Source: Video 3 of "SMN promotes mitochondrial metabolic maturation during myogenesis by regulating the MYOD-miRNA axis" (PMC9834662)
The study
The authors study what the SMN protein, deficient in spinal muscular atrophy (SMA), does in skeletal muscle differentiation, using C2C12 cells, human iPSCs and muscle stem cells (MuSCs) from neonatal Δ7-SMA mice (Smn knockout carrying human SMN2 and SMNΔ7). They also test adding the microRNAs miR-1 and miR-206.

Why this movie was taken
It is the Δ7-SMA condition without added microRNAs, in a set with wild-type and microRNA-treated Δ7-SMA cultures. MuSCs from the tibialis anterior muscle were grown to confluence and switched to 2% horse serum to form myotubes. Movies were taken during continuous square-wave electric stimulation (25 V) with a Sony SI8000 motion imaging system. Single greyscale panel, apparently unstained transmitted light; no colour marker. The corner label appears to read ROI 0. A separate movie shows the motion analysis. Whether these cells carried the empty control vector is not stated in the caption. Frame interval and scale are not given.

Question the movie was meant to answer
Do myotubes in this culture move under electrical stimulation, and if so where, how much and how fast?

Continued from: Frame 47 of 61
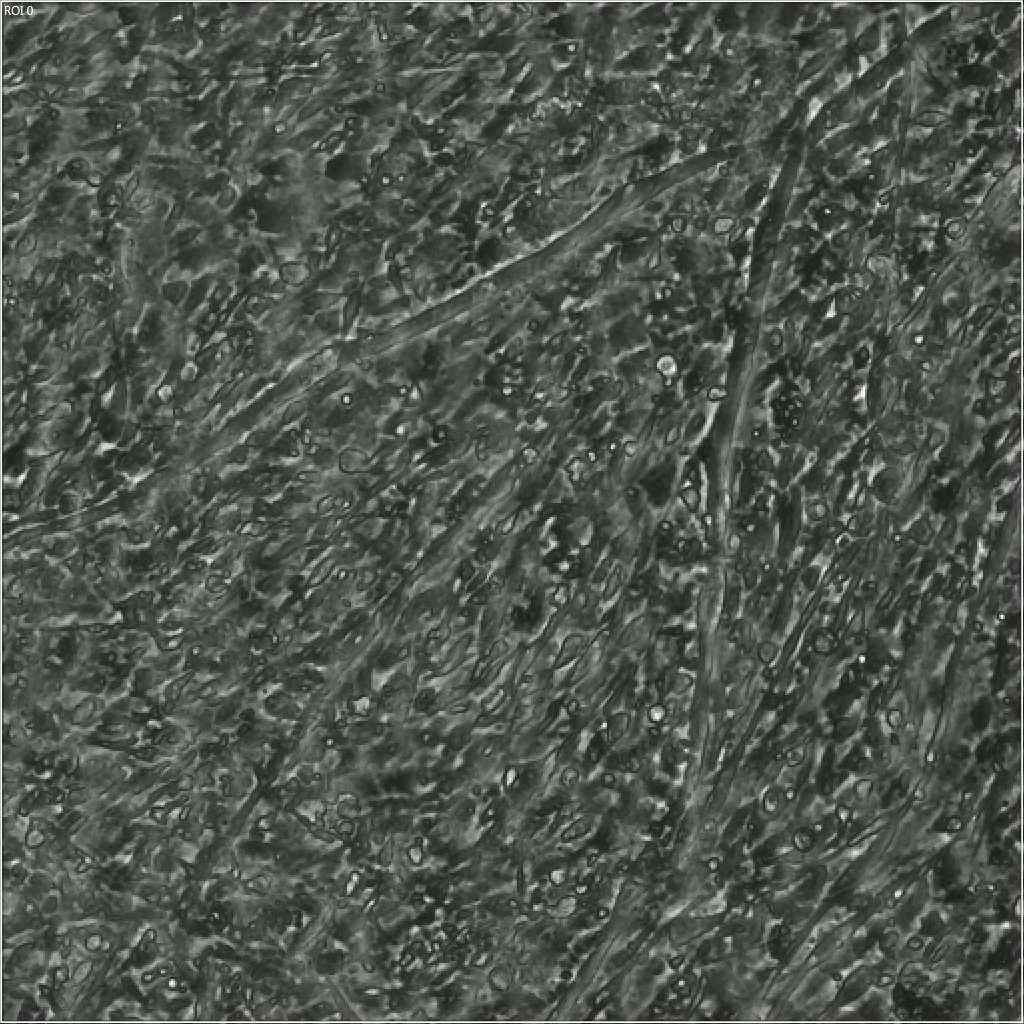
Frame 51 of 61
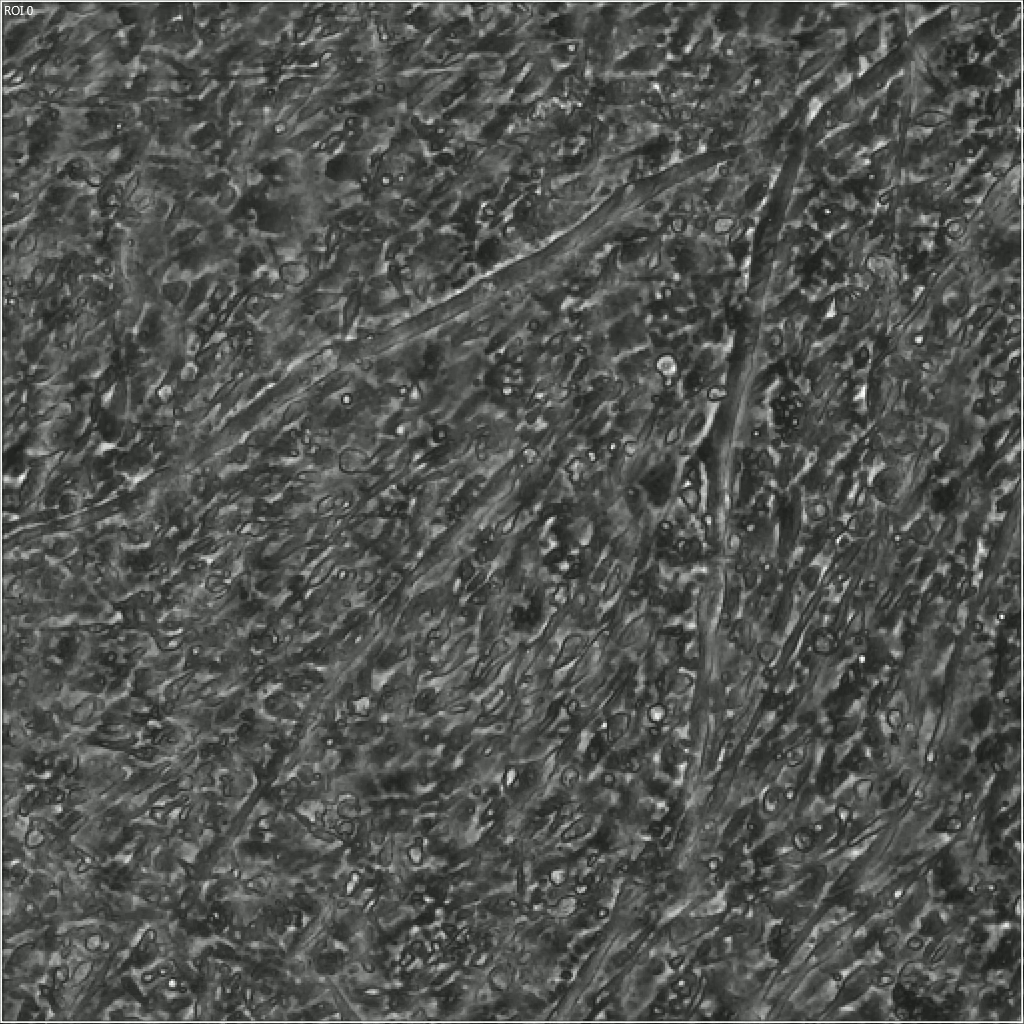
The myotubes are at rest from frame 47 to frame 51, the quiet part of the cycle. The shallower tube, the lower half of the steeper tube and the slender tubes branching away from it keep their edges, with no shortening or passive tugging. Only the granular cell or debris beside the steeper tube's narrow stretch keeps jittering, out of step with the contractions, so it is probably not being pulled by the tube.

One cause familiar from SMA in the animal can be set aside. There, muscle weakness arises partly from motor neuron loss and failing neuromuscular junctions, but this culture was started from muscle stem cells, and field pulses act directly on the muscle membrane without needing a nerve. Any weakness in the contractions here should therefore lie in the muscle cells or in their culture conditions, such as maturity, attachment or effective field strength. The stem cells came from neonatal SMA muscle, however, so disturbed innervation or illness in the animal could have altered them before isolation.

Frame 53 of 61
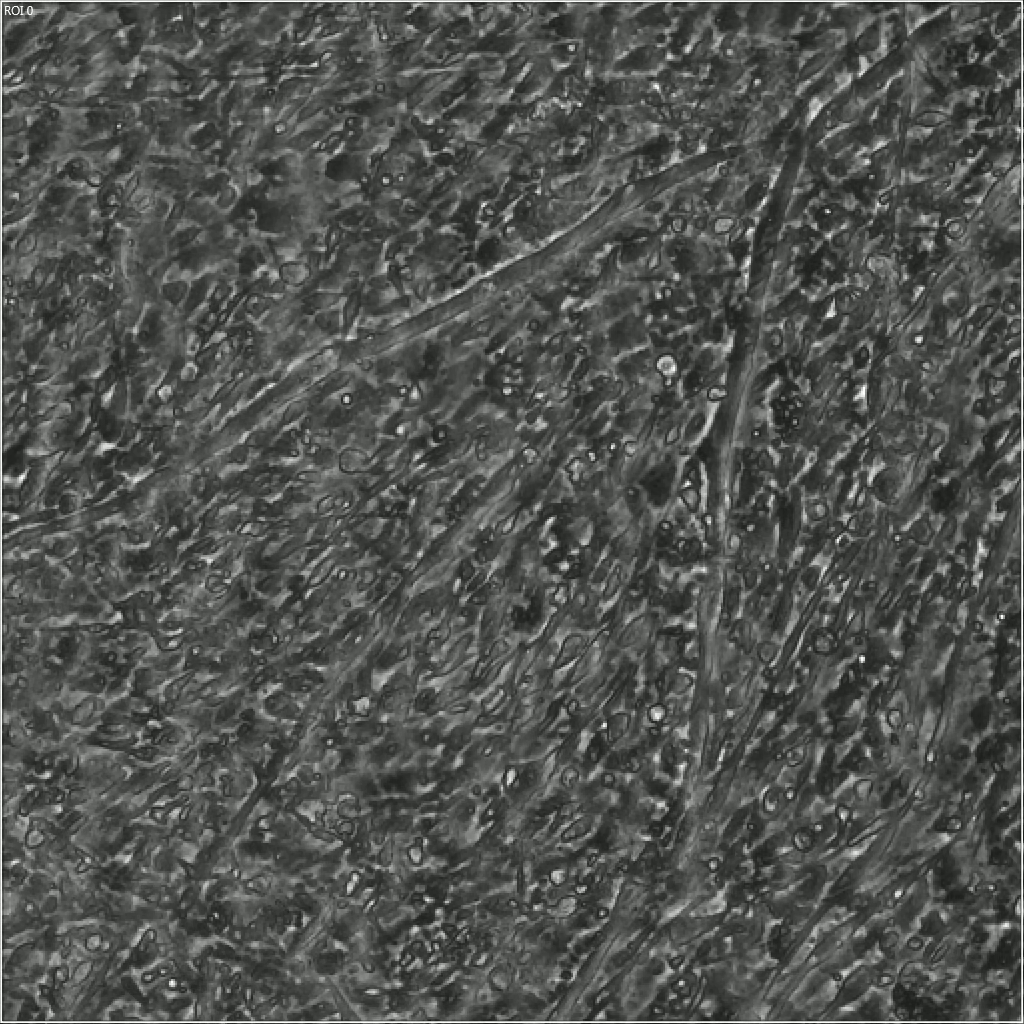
A fourth contraction starts between frames 51 and 53. The top of the steeper tube, its stretch beside the narrowing and parts of its lower half shift together, the middle stretch of the shallower tube bows again, and its far stretch is partway through the same movement. The slender cell near the steeper tube moves with them, while most of the mononucleated layer stays put.

It comes about 16 frames after the third, again at the same places, which further supports pacing. The steeper tube now moves along more of its length than a single attachment point would explain, so it is probably contracting itself rather than only being tugged by the shallower tube at their converging end. Both tubes can therefore be excited, and what limits them appears to be how far they shorten, although firm anchorage would have the same effect.

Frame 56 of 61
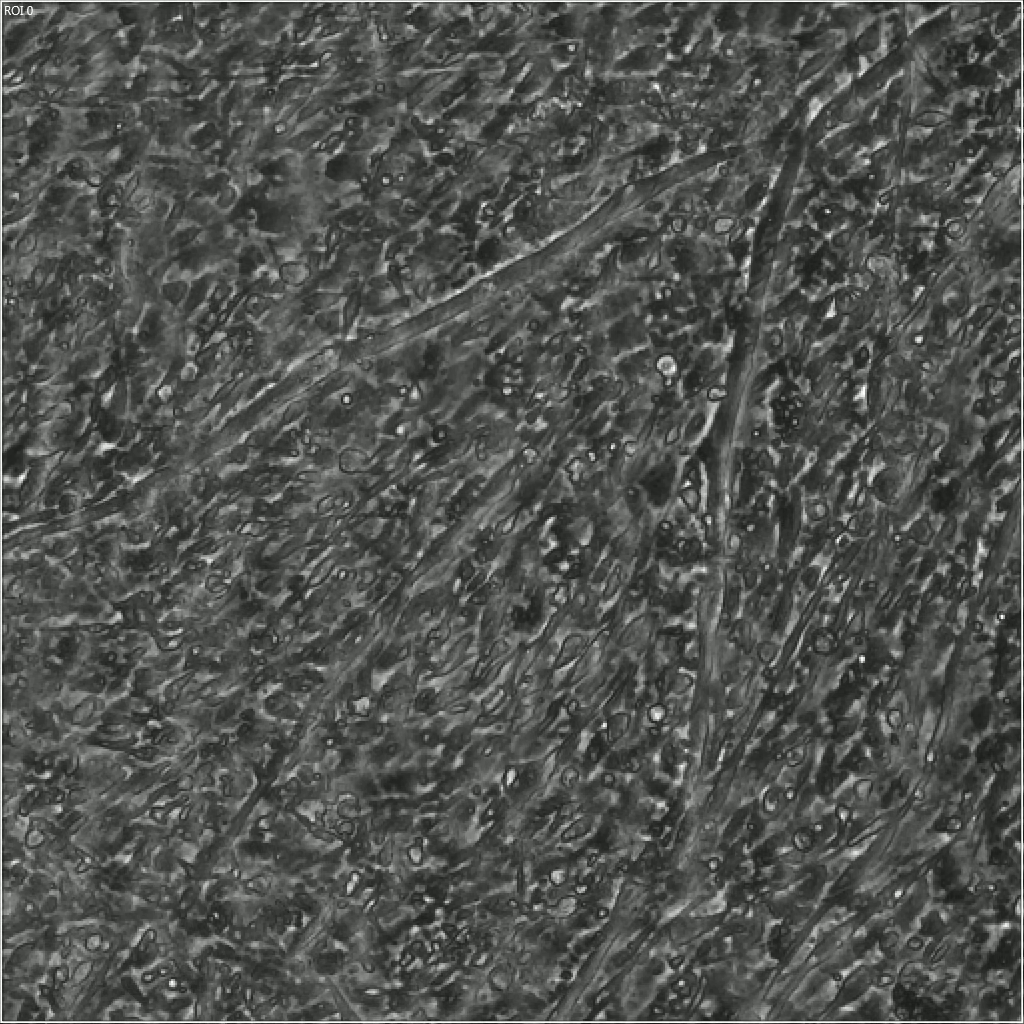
The fourth contraction peaks at about frame 54. The far stretch of the shallower tube reaches its full sideways excursion, about as large as in the first, and holds it to frame 56. The middle stretch also peaks near frame 54 and then begins to recoil, and the steeper tube beside its narrow stretch starts back too.

Low SMN could limit such contractions at the force-producing end itself. In other work, SMN has been found at the Z-discs of skeletal muscle, where thin filaments from adjacent sarcomeres are anchored (PMC3012718), and young SMNΔ7 mouse muscle shows focal sarcomere disruption and altered triads before motor neurons are lost (PMC11595111). Those are only candidates here, because no sarcomeres are resolved. The response is still reproducible, so excitation and calcium release are not abolished.

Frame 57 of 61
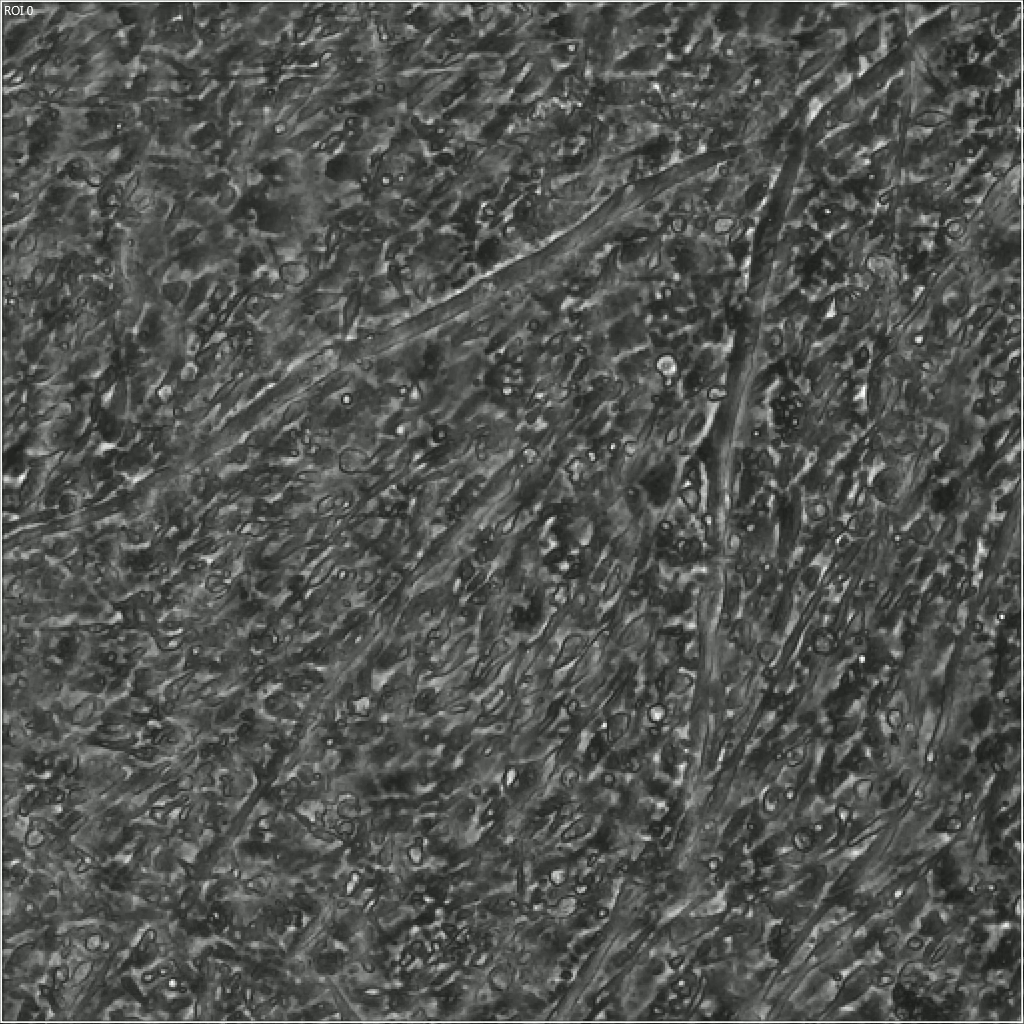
Relaxation spreads from frame 56 to frame 57. The middle and far stretches of the shallower tube each move back by about a fifth of their excursion, and the upper stretch of the shallower tube and the top of the steeper tube ease back with them. The rounded bodies in the wedge between the two tubes hold their spacing.

The wedge is a sensitive place for detecting unequal pull, because a tube that contracted strongly near the converging end should distort the cells lying in it. The tubes have moved on both sides of it and the cells between have hardly followed. So little force passes sideways into the layer, probably because these movements are small and the unfused cells are only loosely coupled to the tubes.

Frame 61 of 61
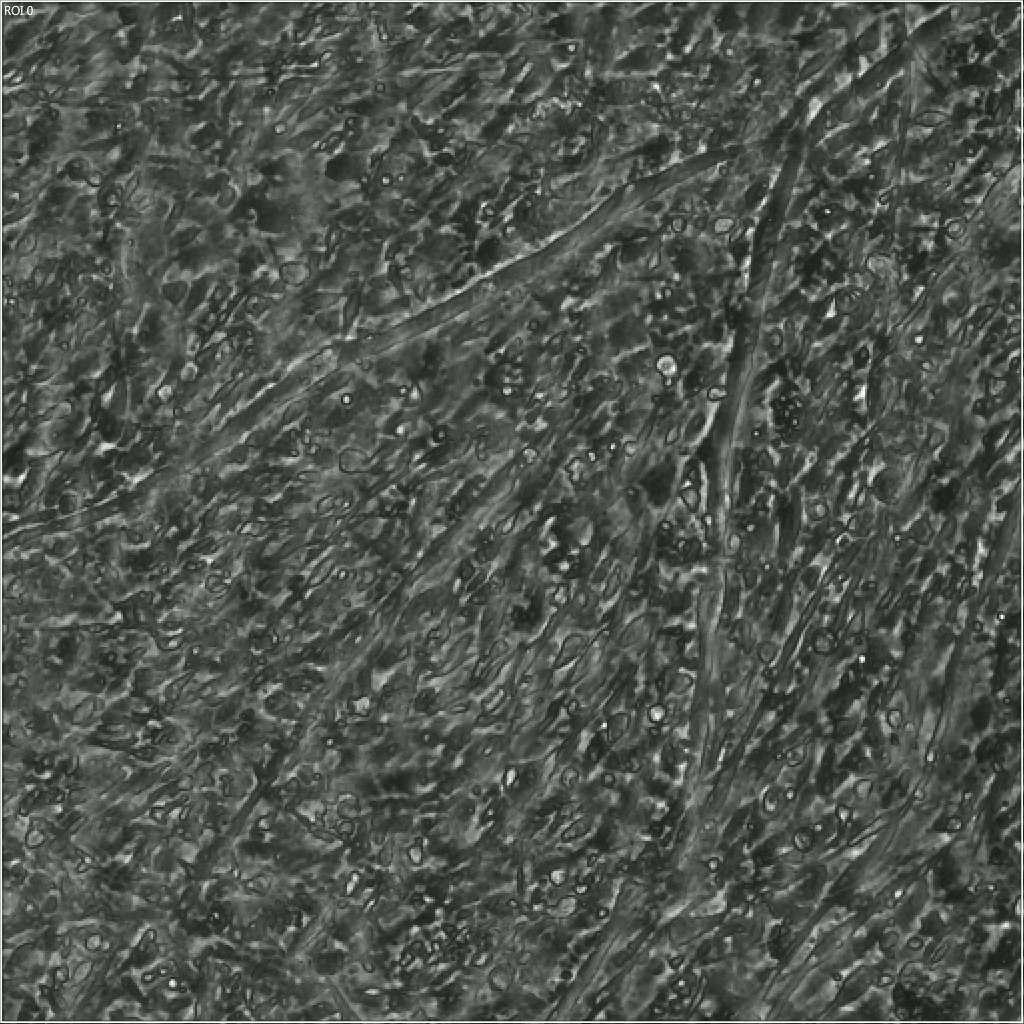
The myotubes end the movie relaxing from their fourth contraction. From frame 57 to frame 61 the middle of the shallower tube returns to rest and its far stretch nearly so, the top of the steeper tube eases back, and the faint tube below the shallower one keeps its edges.

For the movie's question, these low-SMN cells do move under stimulation, but weakly and locally: four contractions of the shallower tube's far stretch about 16 to 17 frames apart, each shifting it by no more than a few per cent of its width. It jumps within a few frames and relaxes over roughly ten.

The sister wild-type field repeats at the same interval, which points to the pacing, but movement there spreads over much more of the field and is larger. The culture given miR-1 and miR-206 moves over an intermediate area. That pattern fits low SMN reducing contraction and the microRNAs partly restoring it, though single fields recorded at different brightness cannot prove it.

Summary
Δ7-SMA muscle stem cells, crowded together and starved of growth factors, had already fused into some long myotubes by frame 1. Two large tubes converge toward one end, and fainter tubes run among many short cells, probably unfused myoblasts. In mature muscle, a field pulse depolarises the membrane, Cav1.1 opens ryanodine receptors, calcium activates the sarcomeres, and SERCA then restores rest.

The two large tubes do contract, weakly and in places. The far stretch of the shallower tube bows sideways and returns four times, peaking near frames 6, 21, 37 and 54. Its middle and upper stretches and parts of the steeper tube move with it in the last three. Each contraction develops within a few frames and relaxes over roughly ten. Most of the mononucleated layer and the faint lower tube hardly move, and no tube detaches, blebs or hypercontracts. At least parts of both tubes probably complete excitation, calcium release and shortening. The small size could come from few aligned sarcomeres, little calcium or firm anchorage, and these frames cannot choose between them.

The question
The myotubes move, but little. Where: the far and middle stretches of the shallower tube most, then the top of the steeper tube, its stretch beside the narrowing and a slender cell near it. How much: about 1 pixel at most in a 1024-pixel field, a few per cent of a tube's width, with rhythmic movement in about 5% of the field. How fast: a jump within a few frames, repeating every 16 to 17 frames; without the frame interval this cannot become a speed in micrometres per second. The authors' motion map of this field marks the same shallower tube at about frames 4, 20, 37 and 53.

The wild-type field and the microRNA-treated Δ7-SMA field from the same set repeat at the same interval, so pacing is the likely trigger. Rhythmic movement covers about 43% of the wild-type field and 15% of the microRNA-treated one. This fits reduced contraction with low SMN and partial rescue, but a second Δ7-SMA field from the paper's related set moved over about 24%, so fields vary widely. Brightness and compression also differ between movies, and compression smears the timing of small movements here, so the comparison is suggestive rather than conclusive.

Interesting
1. Contraction is local: the same stretches move each cycle, and the middle of the shallower tube relaxes before its far end. Sarcomeres may be assembled unevenly along the tube, or attachments may differ. Young SMNΔ7 muscle has focal sarcomere and triad lesions (PMC11595111), but this is only a possible parallel. Confidence is high in the pattern, low in the cause. α-Actinin staining after calcium imaging of the same tube would test it.

2. The steeper tube narrows midway, where small cells cluster (frames 1–61), and it moves sideways there. This could be a recent fusion junction, a thinning stretch or cells lying over the tube. Confidence is high that it narrows, low about why. Membrane dye, nuclear stain and time-lapse through differentiation would distinguish these.

3. Granular material beside that narrowing jitters from about frame 9 onward, out of step with the contractions, and rounded refractile bodies and dark granular clusters persist throughout the layer. They could be dying myoblasts, detached cells or debris, and death could limit the cells available for fusion. Confidence is moderate that some are dead or dying, low that SMN matters. Cleaved caspase-3 and viability staining, with fusion index, should be compared against wild-type cultures.

